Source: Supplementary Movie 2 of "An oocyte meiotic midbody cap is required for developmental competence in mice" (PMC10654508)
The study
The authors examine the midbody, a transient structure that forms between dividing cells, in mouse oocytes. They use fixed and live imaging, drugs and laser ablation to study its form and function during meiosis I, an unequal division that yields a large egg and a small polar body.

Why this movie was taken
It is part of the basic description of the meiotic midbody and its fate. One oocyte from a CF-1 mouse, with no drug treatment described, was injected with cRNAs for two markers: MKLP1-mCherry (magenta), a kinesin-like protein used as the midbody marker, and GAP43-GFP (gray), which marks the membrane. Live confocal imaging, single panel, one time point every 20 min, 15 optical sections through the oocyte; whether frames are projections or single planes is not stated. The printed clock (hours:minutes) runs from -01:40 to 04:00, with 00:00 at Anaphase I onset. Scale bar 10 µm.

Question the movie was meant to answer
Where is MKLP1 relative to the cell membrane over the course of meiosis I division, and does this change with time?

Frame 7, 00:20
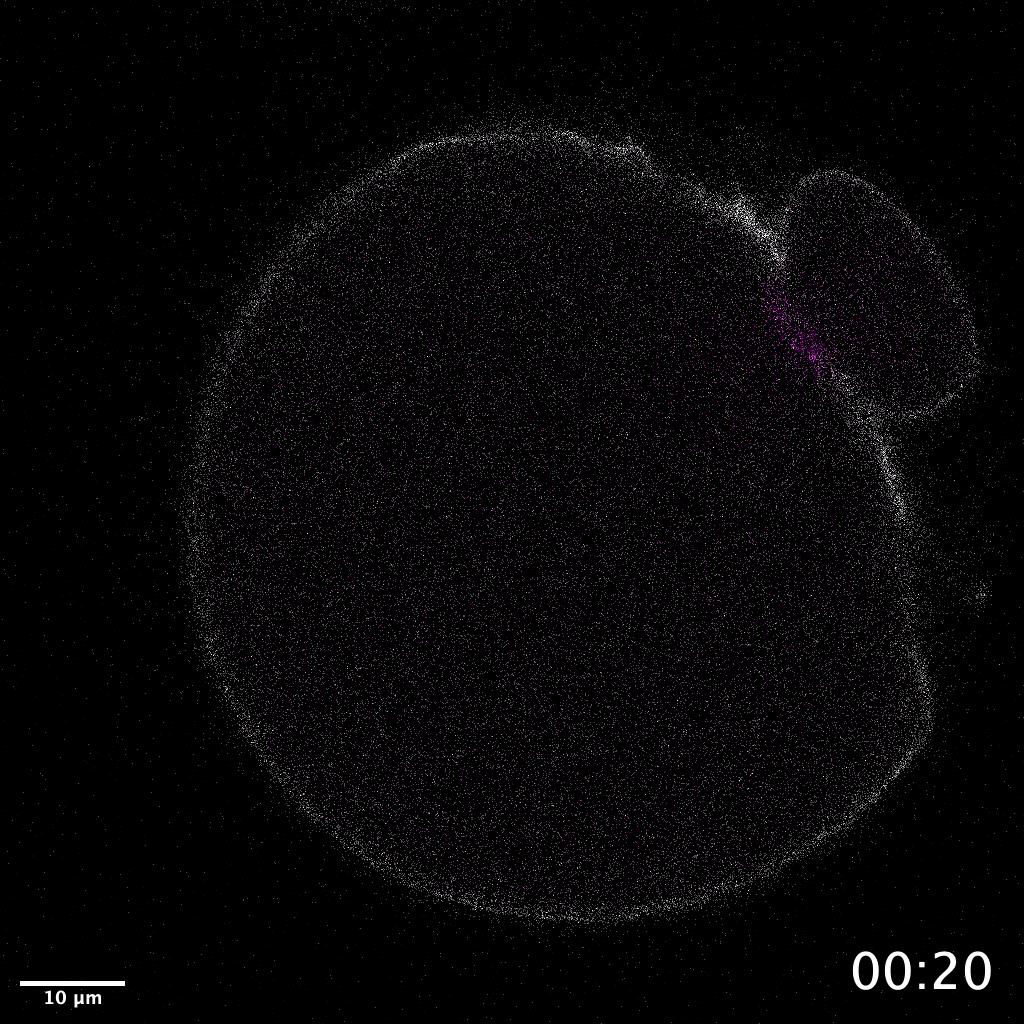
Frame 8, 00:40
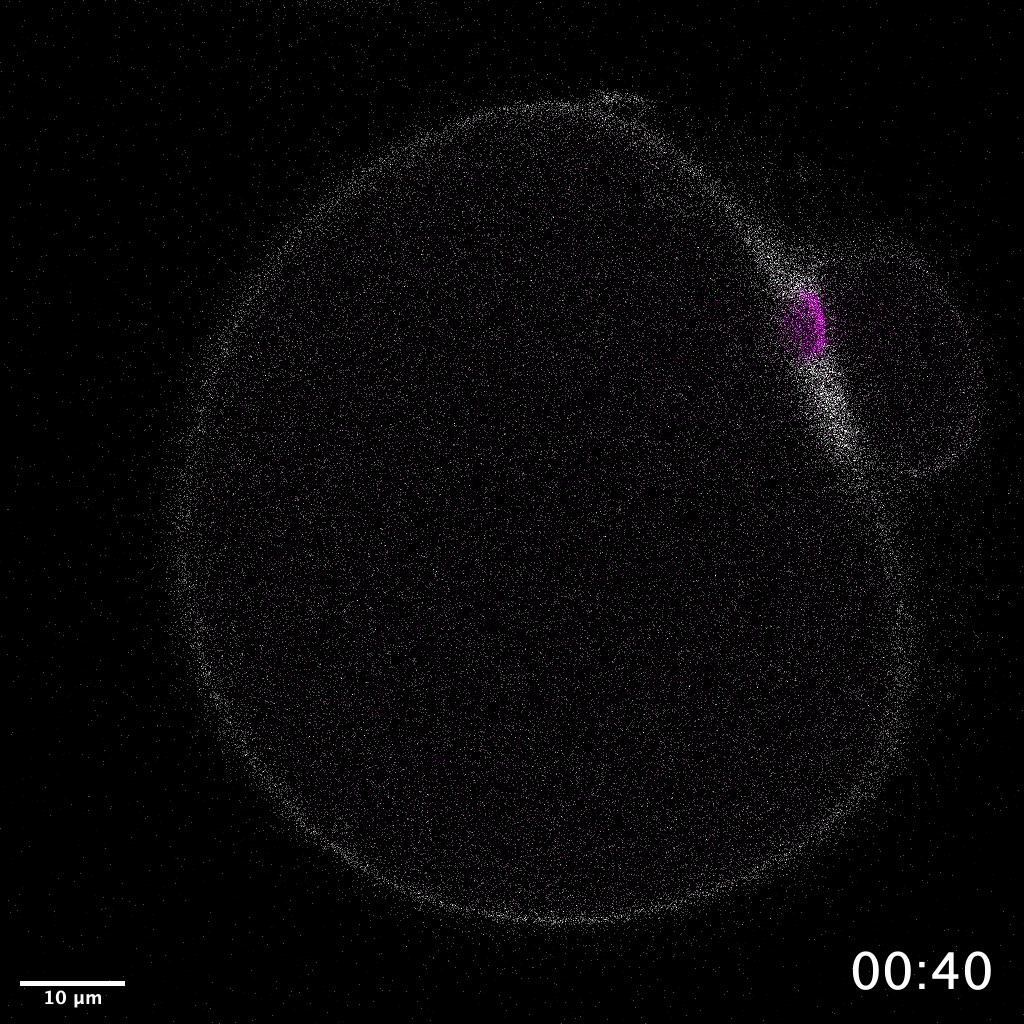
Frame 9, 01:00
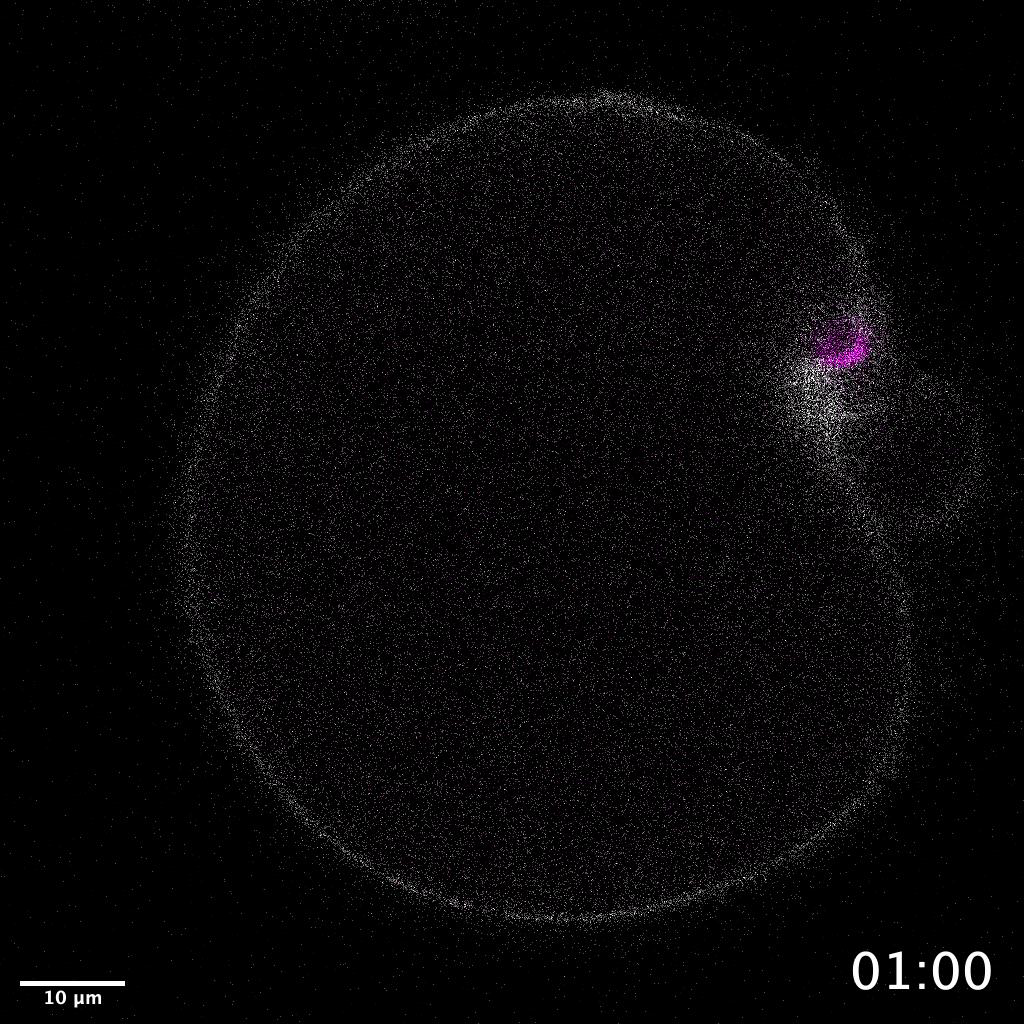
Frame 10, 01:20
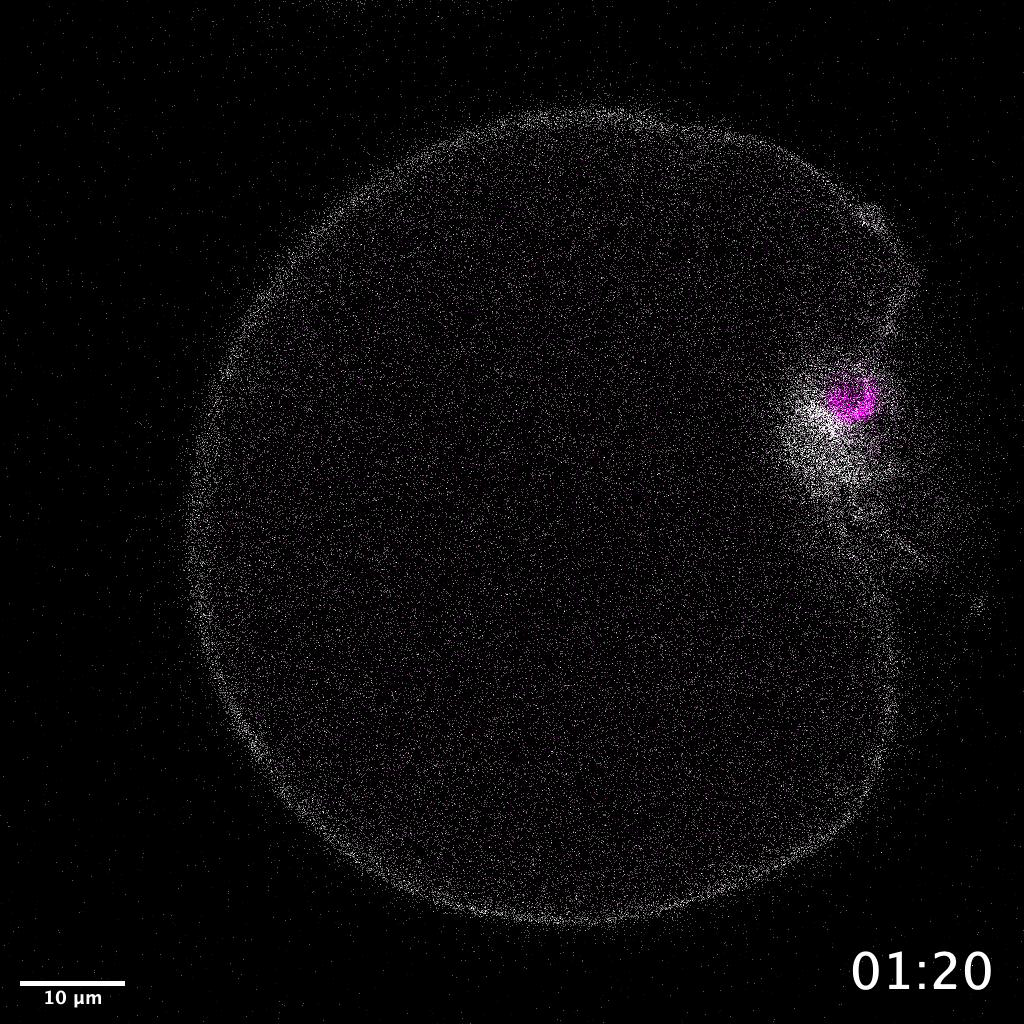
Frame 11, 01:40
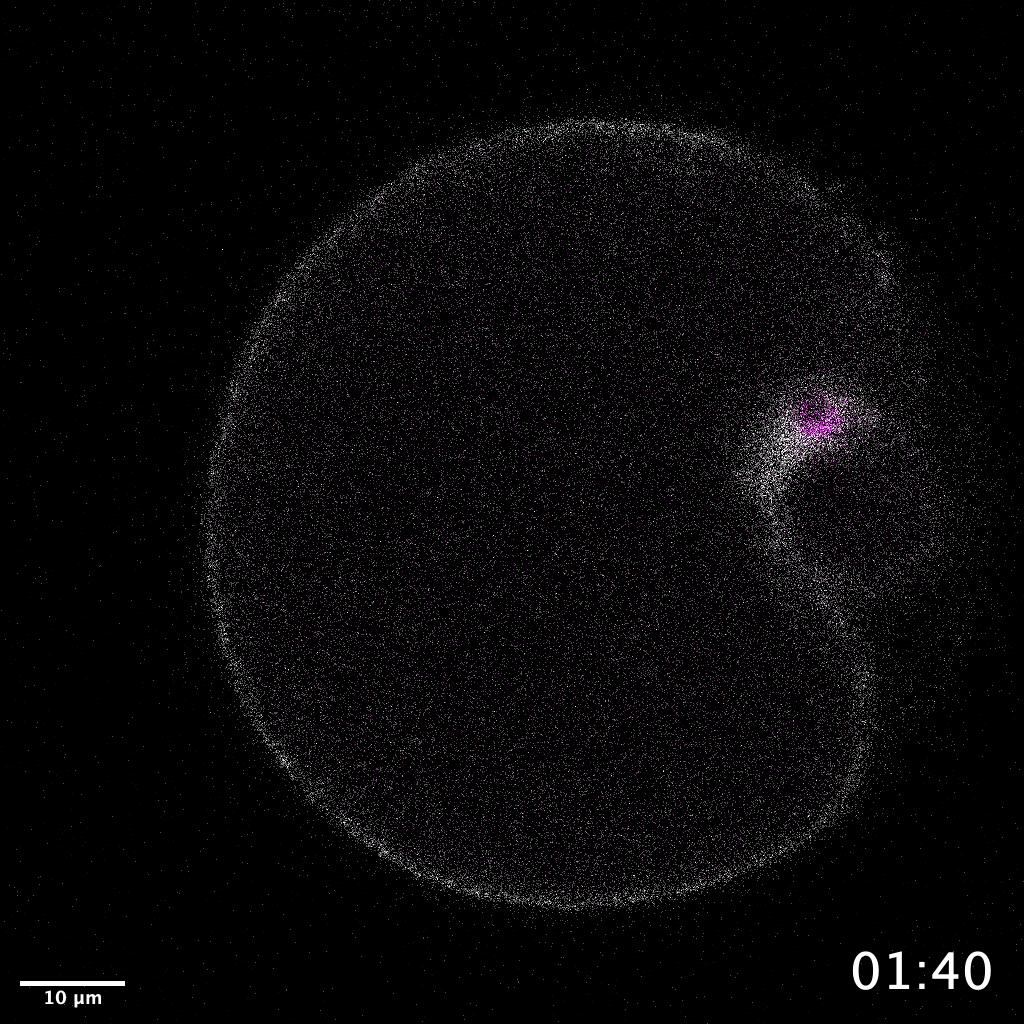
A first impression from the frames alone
MKLP1 forms a crescent or cup whose convex bright face points at the polar body. Frames: at 00:40 a sharp bright MKLP1 arc bows toward the polar body, with dim haze on the egg side. At 01:00, 01:20 and 01:40 the bright side still faces the polar body although the bridge has turned and moved. A simple antiparallel overlap should be roughly symmetric, so the midbody appears to carry polarity matching the unequal division. Known from other work: a review describes a centralspindlin cap in mouse oocytes that limits exchange between egg and polar body (PMC13689505), so the structure may not be new. Inference: because it already bows at 00:40, the polarity arises during constriction, not after the midbody matures. Tilt of a symmetric ring is less likely because the bright side tracks the polar body across several orientations.

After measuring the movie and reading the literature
Known cup in egg midbody faces polar body
While a mouse egg pinches off its tiny polar body, the protein MKLP1 at the connecting bridge curves into a cup bulging toward the polar body and later flattens; the cup is real, but it is the source paper's own headline result.

The 3D shape of this oocyte's midbody cannot be tested, because only one image per time point was published. The crescent itself can be, and it is there.

When a mouse oocyte completes meiosis I it divides very unequally, and the bridge to the polar body carries a midbody marked by the kinesin-like protein MKLP1. The first reader saw MKLP1 bow toward the polar body between 00:40 and 01:40. In 4 of 4 of those frames the bright ridge is convex to the polar body, by 8.0, 9.0, 13.2 and 4.1 px, each excluding zero under pixel thinning and under all 36 analysis settings. The signal is unsaturated, and the method recovers flat, forward and reversed synthetic arcs. By 02:00 the band is nearly flat; then it curves slightly the other way, along the polar body. The weakest frame is 00:40: its brightness lies more along the arc than toward the polar body. The dim egg-side haze is visible but not statistically established.

Movie 1, a second oocyte with MKLP1-GFP, bows the same way in 4 of 4 frames from 00:40 to 01:40; at 00:20 the answer depends on settings, and some curvature persists at 02:20, when the paper calls the cap gone. The compressed oocyte of Movie 3 is close to straight, with small view-dependent values. I did not measure Movie 6.

The interpretation, a midbody polarity matching the unequal division, is supported, but it is the source paper's main result. Its abstract announces a cap orientated toward polar bodies; the text gives its rise by 01:00 and loss by 02:20; Figure 1j shows the crescents; this movie is Figure 2b; Figure 5a shows the cup with egg and polar body marked. Endogenous MKLP1, RACGAP1 and super-resolution images, and loss after compression or nocodazole cover most checks the first reader proposed. The cited review describes the same structure.

What is left is one time point: curvature is measurable at 00:40, in frames labelled Anaphase I, in 2 of 2 live oocytes. A cap fully formed at 01:00 must begin earlier, sampling is every 20 min, and the spindle in Movie 1 is bent at that moment. Cause and mechanism were not tested. The observation is confirmed and, beyond that detail, not new.

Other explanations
1) Symmetric ring seen at a tilt: could give either sign; sign is + in 8 of 8 frames over two oocytes at 00:40-01:40, and the paper's STED and 3D images show a dome. It cannot be tested in this oocyte without the stack; it probably explains the hollow ring in frames 17-18. About 2%.
2) Bending with the membrane around the PB: would bow toward the egg, as frames 13-16 do, the opposite sign. In Movie 1 the spindle is bent at 00:40, so some passive curving of the band there is not excluded. About 1% as the main cause.
3) Overexpression artefact: endogenous MKLP1 shows the cap. Under 1%.
4) Noise, saturation, focus: frames 8-11 exclude zero and are unsaturated. Movie 1 has 2-68 saturated pixels in frames 15-19; the blue channel gives the same result but saturates similarly, so it is not independent. Under 1%.

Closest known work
PMC10654508 (source, opened): same cap, protein, orientation, stage and live approach. Left over: only that curvature is measurable at 00:40, one time point before its 'fully formed' 01:00. PMC10602078 (its preprint, opened at passages): same statements. PMC13689505 (2026 review, opened at passages): ring plus cap protruding toward PB1, acting as a barrier. PMC7760350 (ascidian polar body midbody remnant, not opened, search entry only): different organism; remnant tethers polar bodies.

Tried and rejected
Whole-mask fit and skew: understated the frame 8 arc, because haze widens the mask. Block bootstrap: included zero even for a synthetic arc, so discarded; replaced by half-pixel thinning and a 36-setting sweep. My first draft's claim that Movie 1 bows from 00:20 is withdrawn: it depends on settings. Movie 3 as an exact zero control: small, view-dependent values.

